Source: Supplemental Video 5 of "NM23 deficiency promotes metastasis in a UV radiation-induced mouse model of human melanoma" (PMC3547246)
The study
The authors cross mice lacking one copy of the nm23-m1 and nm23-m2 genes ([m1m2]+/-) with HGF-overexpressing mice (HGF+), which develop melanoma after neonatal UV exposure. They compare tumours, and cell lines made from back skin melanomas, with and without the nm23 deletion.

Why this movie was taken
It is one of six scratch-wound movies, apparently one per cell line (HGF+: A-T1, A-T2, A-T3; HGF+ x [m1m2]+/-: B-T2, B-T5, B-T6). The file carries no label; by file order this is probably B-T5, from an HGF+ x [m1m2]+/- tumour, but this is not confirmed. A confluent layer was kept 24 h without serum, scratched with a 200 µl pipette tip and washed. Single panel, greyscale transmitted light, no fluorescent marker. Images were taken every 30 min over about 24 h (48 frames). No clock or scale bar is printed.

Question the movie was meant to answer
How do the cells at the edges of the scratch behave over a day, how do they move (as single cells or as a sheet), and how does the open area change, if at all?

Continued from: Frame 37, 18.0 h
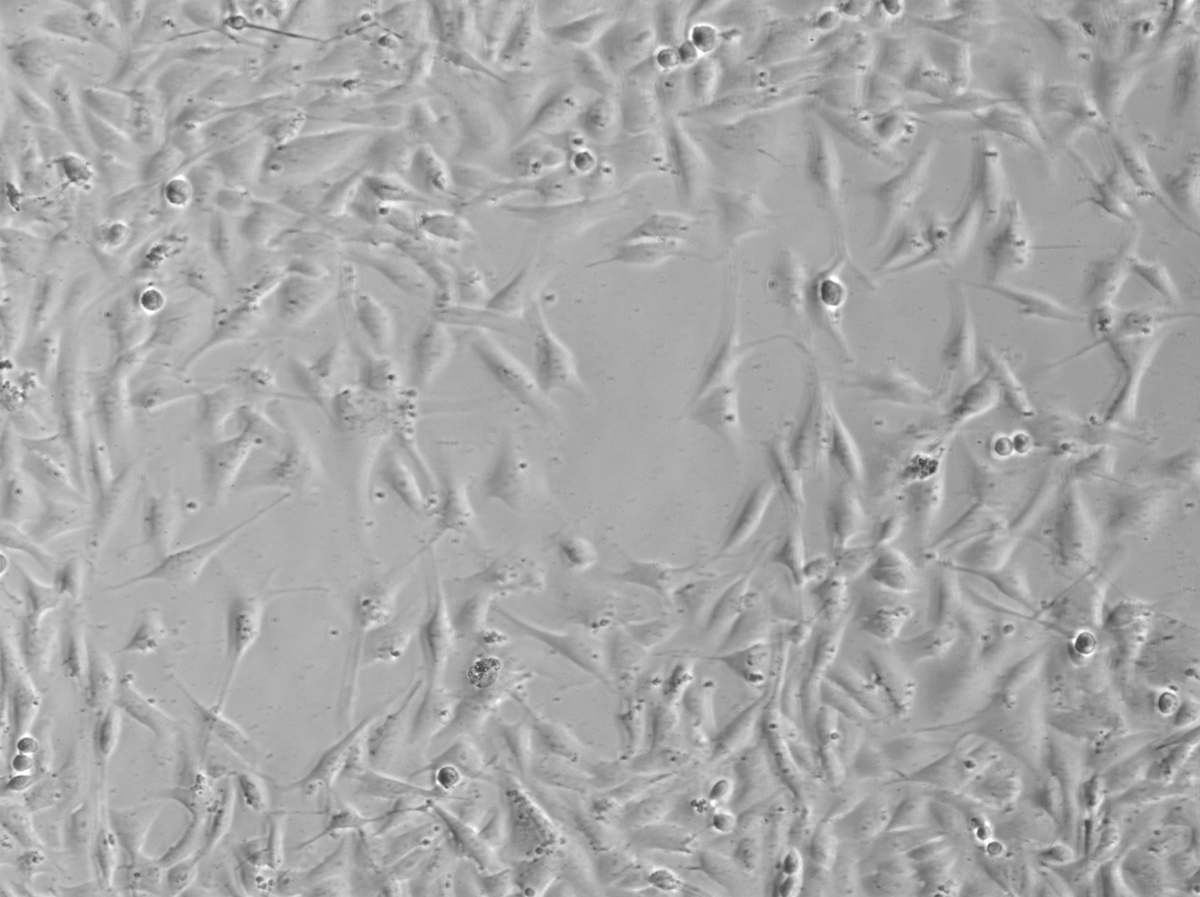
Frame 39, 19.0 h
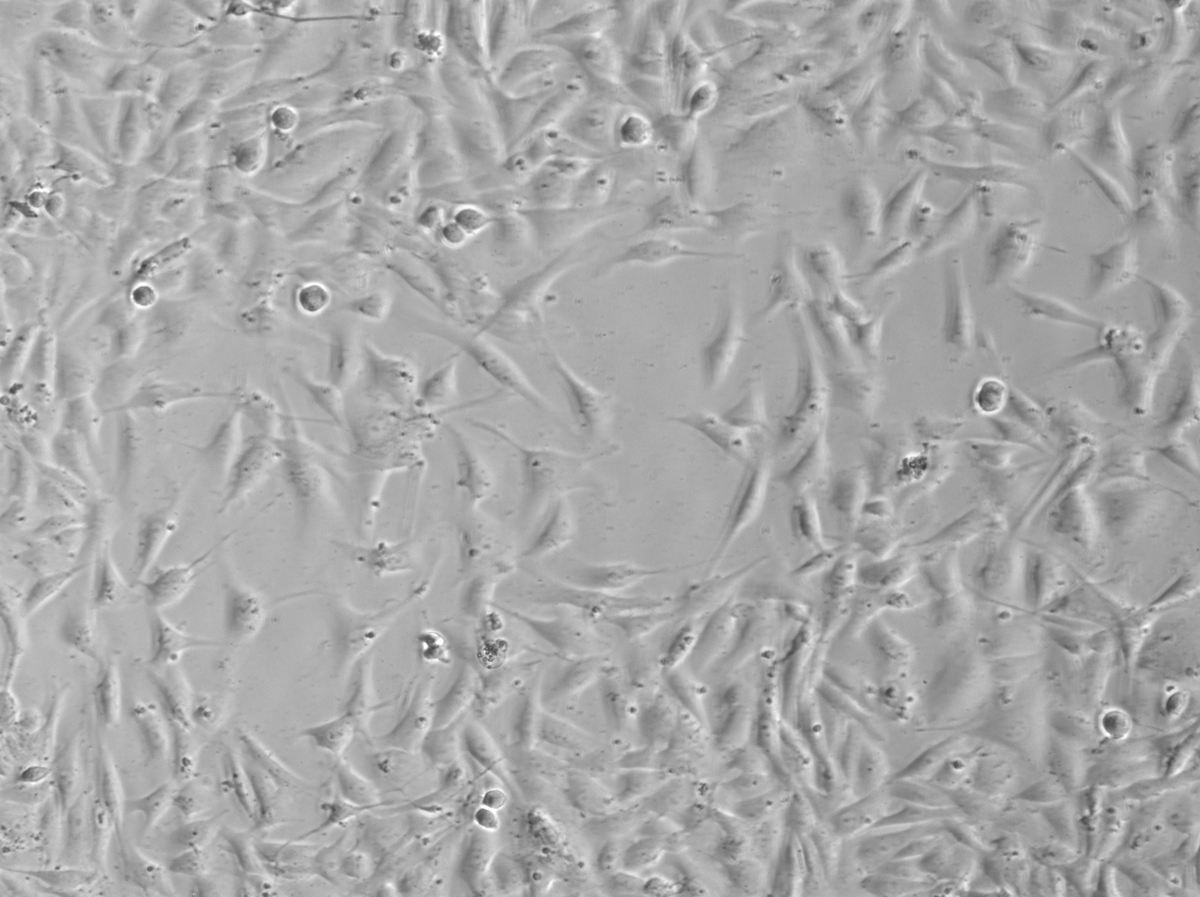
The melanoma cells fill the wound from both sides while division still shuffles the front. The tethered upper leader was in mitosis: it became a pair by 18.5 h, and its probable daughters have elongated by 19 h, thickening the bridge between the central and narrower pockets. A spindle there rounded by 19 h. In the upper layer a cluster of three round bodies appeared by 18.5 h; a multipolar division is possible, but so are overlapping cells.

On the wide side, the lower cell lost its long tail by 18.5 h with little net advance, again fitting slow rear release, while the oblique leader later shortened. In the central pocket, two linked cells have come apart, and a half-rounded lower front cell respread and turned obliquely. Pockets have shrunk but none has closed.

A lower front cell rounded at 18.5 h and is now knobbly, through division or apoptotic blebbing. Of the two cells that stayed round through 18 h, the lower one no longer stands out as round by 18.5 h, while a cell beside it became a sphere and is a pair now. The upper one is still round, perhaps only a slower daughter, though arrest or death remains possible.

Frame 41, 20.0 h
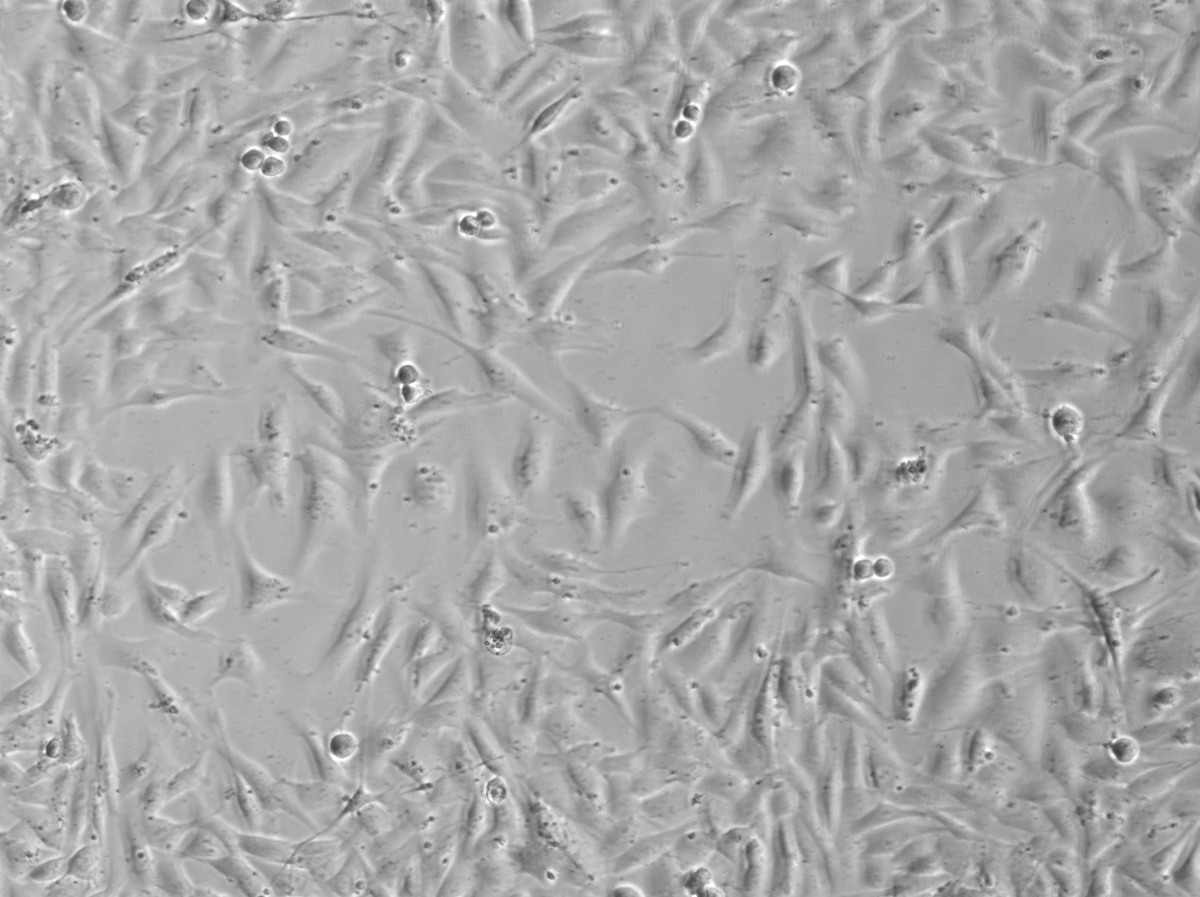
The melanoma cells are dividing the remaining wound into smaller pockets, while mitosis at its borders takes cells out of migration only briefly. In the central pocket, a cell from the column on the narrow side stretched into a long spindle and touches an upper leader again by 20 h, so that link reforms by protrusion across open space. Lower cells spread beneath it, but open areas remain on either side.

A lower front spindle was already a pair at 19.5 h, and its daughters have respread by 20 h: the whole detour took about an hour, fast enough to keep supplying the front. Two bridge-region cells that rounded by 19.5 h are now pairs, and two neighbouring upper spheres have become four round bodies.

The knobbly lower cell gave way to elongated cells, favouring division over apoptosis. The upper cell that had stayed round for about two hours had flattened by 19.5 h, which argues against arrest or death, and the large upper spheres seen at 19 h have split or flattened. New spheres on both sides show that cycling continues.

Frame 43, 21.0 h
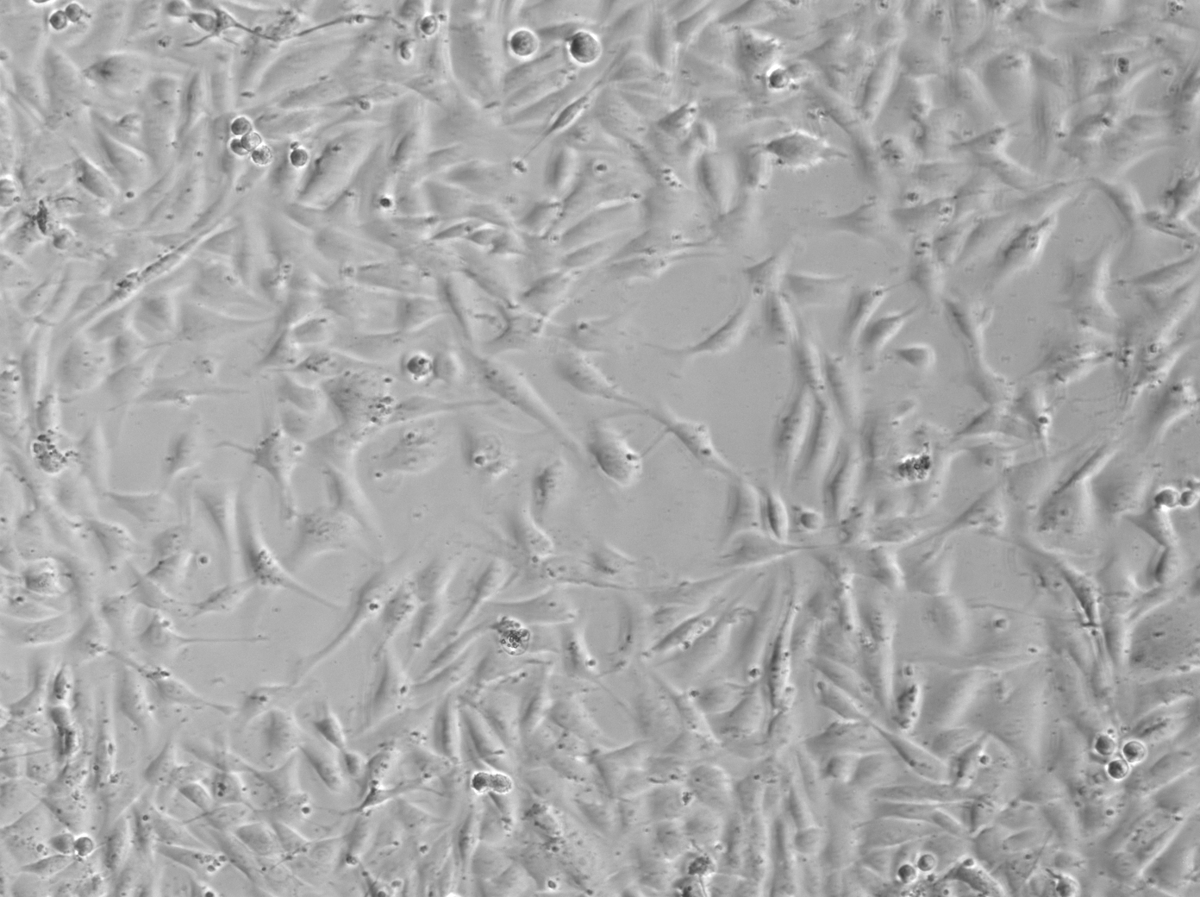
The melanoma cells are splitting the central pocket by chaining single cells end to end. The long spindle lengthened until it reached the loose column while keeping its link to the upper layer. Nearby, an upper leader pushed deeper toward a lower cell that shortened and broadened as it moved up, and the two now meet. Tension along such thin chains may hold the links, but open areas remain on both sides.

Division keeps feeding the bridges. The pair at the column's base lost its rounded form by 20.5 h and now appears to have merged into a starburst of stretched cells. A fresh sphere beside the narrow pocket became a pair by 21 h, while a lower sphere split and respread within the hour. Another gave three round bodies by 20.5 h, still three now, suggesting tripolar mitosis, although an adjacent rounded cell could supply the third.

Closure is not one-way: behind the upper margin a cell contracted to a spiky outline, probably on retraction fibres, leaving a small opening beside it.

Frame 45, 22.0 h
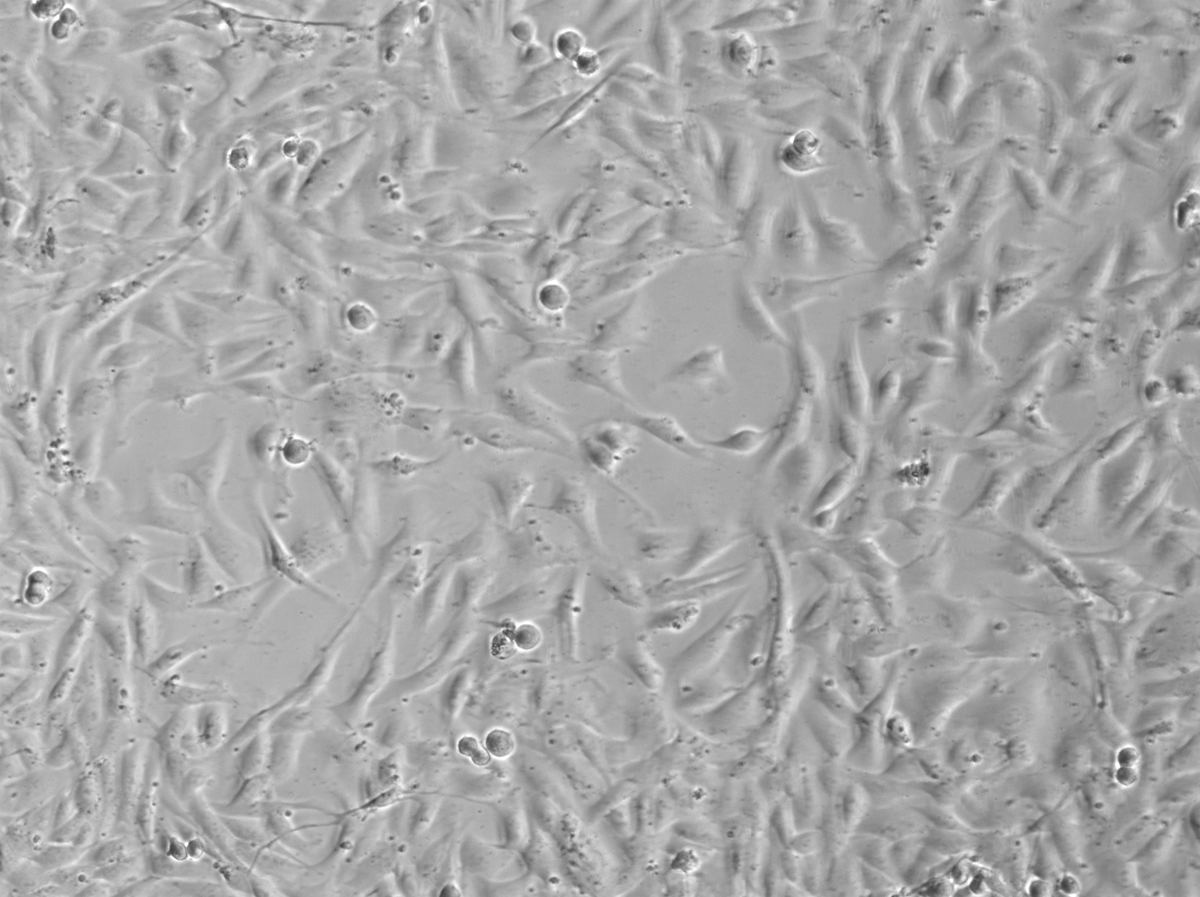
The melanoma cells show that a retracting shape can be the start of mitosis. The spiky upper cell that I read at 21 h as lost closure was a sphere on thin retraction fibres by 21.5 h and is two-lobed now, so it was probably entering division; neighbours have already spread into much of the opening beside it. The lower cell that shortened as it met the upper leader likewise rounded by 21.5 h and is now irregular and partly respread, perhaps as daughters.

The chain across the central pocket survives this, though it is rearranged: a short, curved spindle now joins it to the column. The column's starburst base has loosened from the lower cells, leaving clear space there. Above the chain, a cell stretching from the column detached by 21.5 h and has become a lone triangular cell in the pocket.

One of the three possible tripolar daughters no longer stands out as round, leaving a pair, so that question stays open. Fresh spheres show continued cycling, and pockets still persist.

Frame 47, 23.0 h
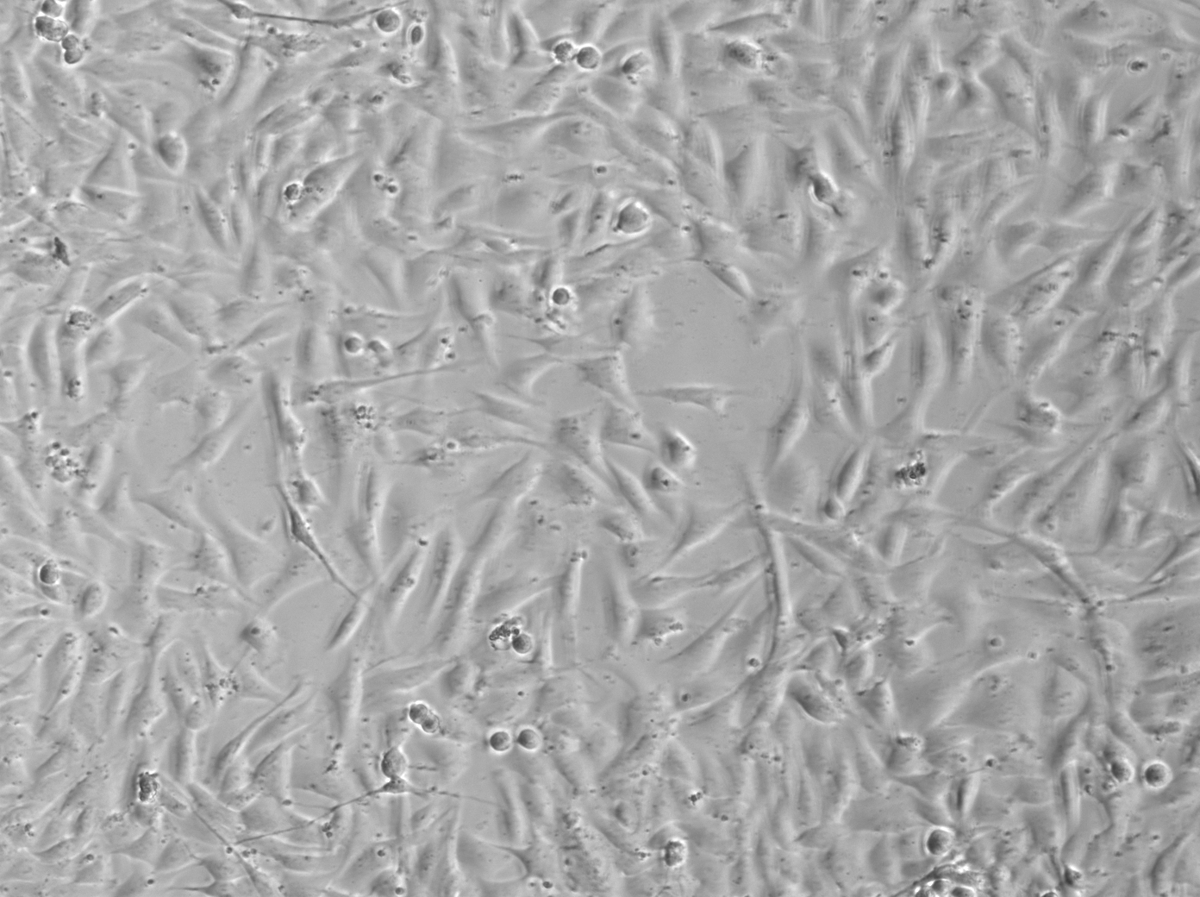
The melanoma cells lose the chain across the central pocket, while division helps build a new link in the smaller pocket left from the formerly wide stretch. The curved spindle was apart from the upper leader's side by 22.5 h and now lies along the opposite side; the two compact cells at the chain's old base do not reconnect it. Weak adhesion or contractile recoil could explain the break, so tension did not hold this chain. The lone triangular cell stretched into a spindle and reaches well across the pocket, a possible replacement.

In the smaller pocket, a sphere split by 22.5 h, and its daughters are elongating in line with an older spindle that reaches the lower cells. Other spheres on both sides also became pairs.

One upper sphere turned knobbly and left a small round body with granules, through apoptosis or uneven respreading. The formerly spiky cell remains compact and irregular, so its division is unproven. After 23 h the pockets are smaller but still open.

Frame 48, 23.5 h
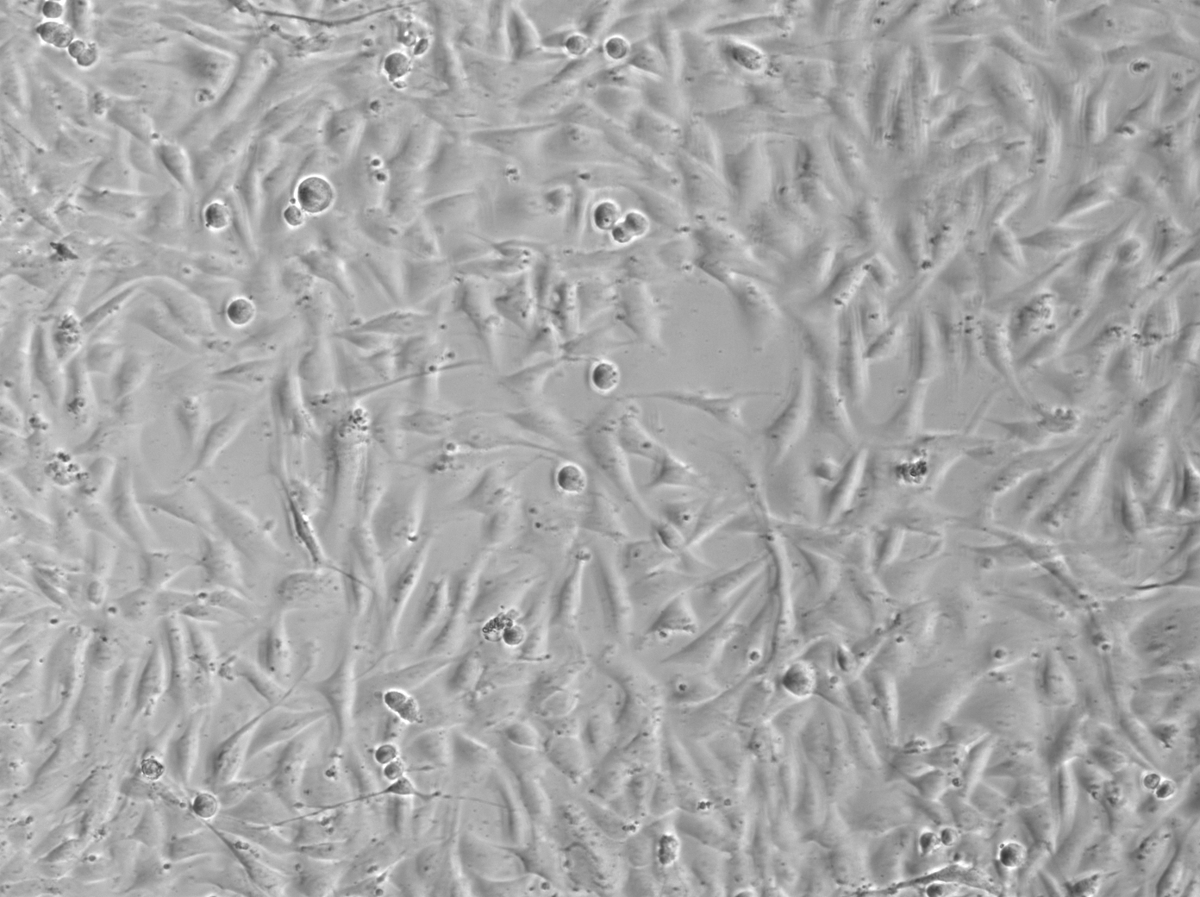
The melanoma cells end the day still closing the wound by single-cell crawling and division, with small pockets left open. In the central pocket, the spindle keeps its body in place but lengthens at both ends: one tip now appears to touch the cells opposite the column, while a thin process reaches back toward the column, so a bridge is re-forming. In the pocket left from the wide stretch, the older spindle stays put and its thin process still links to the lower cells, while another cell beneath it has spread a broad fan into open space.

Mitosis stays fast. A tethered lower sphere is now a pair, and several older pairs have respread. A large upper sphere gave three bodies, through tripolar division or a bleb. A spread cell at the column's edge rounded, as did others on both sides. Flat cells now occupy the knobbly cell's site, favouring respreading over apoptosis.

Over 23.5 h, individuals with transient contacts, not a sheet, nearly filled the gap. Division helped, so closure is not pure motility, and this movie alone cannot show an NM23 effect.

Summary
These mouse melanoma cells fill the wound by combining two activities: individual crawling and division. Freed from neighbours at 0 h, edge cells protruded lamellipodium-like fronts by 0.5 h, probably through Rac–Arp2/3 actin assembly and perhaps fed by HGF–Met signalling. By 3.5 h both margins were advancing and shedding single cells. By 9 h, stretched, separate leaders lay well ahead of both layers. They moved outward overall, but often stalled on a late-releasing rear, reversed or turned.

Mitosis was sparse at first and then rose. About 2–7 rounded cells (mitoses, daughters and a few dying cells) stood out per frame from 1.5 to 7 h, 13–16 from 8 to 11 h, and 15–32 from 11.5 h. This rise of about fivefold outran the roughly twofold growth in occupied area. Cells rounded, often on retraction fibres, and many split and respread within one to two hours, so division briefly removed leaders and then added cells to the front. Early closure therefore relied mainly on crawling, later closure on both. From about 12–13 h, cells from opposite sides met where the gap was narrowest. Links formed, broke and re-formed, dividing the space into pockets by 17–19 h. At 23.5 h the wound was nearly filled. The molecular drivers are inferred, as nothing was labelled.

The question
Edge cells polarise, elongate and crawl mainly as individuals with transient contacts, as a loose stream and not a cohesive sheet. The open area shrinks unevenly, from about 82% of the field at 0 h to 39% at 9 h, 23% at 14 h (bridged on one side), 7% at 19 h (broken into pockets) and about 1% at 23.5 h, when small pockets are still open.

The movie answers this clearly for how the cells move and for closure, but only partly for what drives closure, because division contributes. Alone it cannot show an NM23 effect. In the companion movies, measured the same way, about a quarter to two thirds of the opening remains in the three that file order gives to HGF+ lines, against about 4–21% in the other two given to HGF+ x [m1m2]+/- lines; this line closes most. That fits faster closure with the deletion, but labels are unconfirmed, scratch widths differ and each line is seen once. All six lines carry HGF, so the transgene alone does not set the speed. In mice, the deletion raised metastasis without changing primary growth rate or invasive index (PMC5578037).

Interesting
First, rounding is rare for about seven hours after the scratch, then climbs, with high counts around 12 and 15 h and a dip near 14 h. Starved cells re-entering the cycle, if serum returned with the wash, would fit; HGF may also sustain autocrine cycling. Division and the rise are well supported, synchrony only possible. Repeat with defined serum, a Met inhibitor and a division blocker, which would also isolate migration.

Second, unusually large spheres (12 and 23.5 h) and three-body clusters (18.5, 20.5–21 and 23.5 h) suggest polyploid cells and multipolar mitosis, a possible source of aneuploidy. Confidence is low, since adjacent cells or blebs could look the same. Image labelled chromatin and centrosomes, and measure ploidy.

Third, bridges repeatedly break, some when a cell rounds for mitosis (14.5 h), others when cells retract after touching (16.5 h). The latter could be contact inhibition of locomotion, which EphA–Vav2–RhoA signalling drives in prostate cancer cells (PMC4058079), or weak adhesion. The breaks are well supported, the cause is not. Track collisions against free turns, with cadherins imaged and Eph or RhoA signalling perturbed.

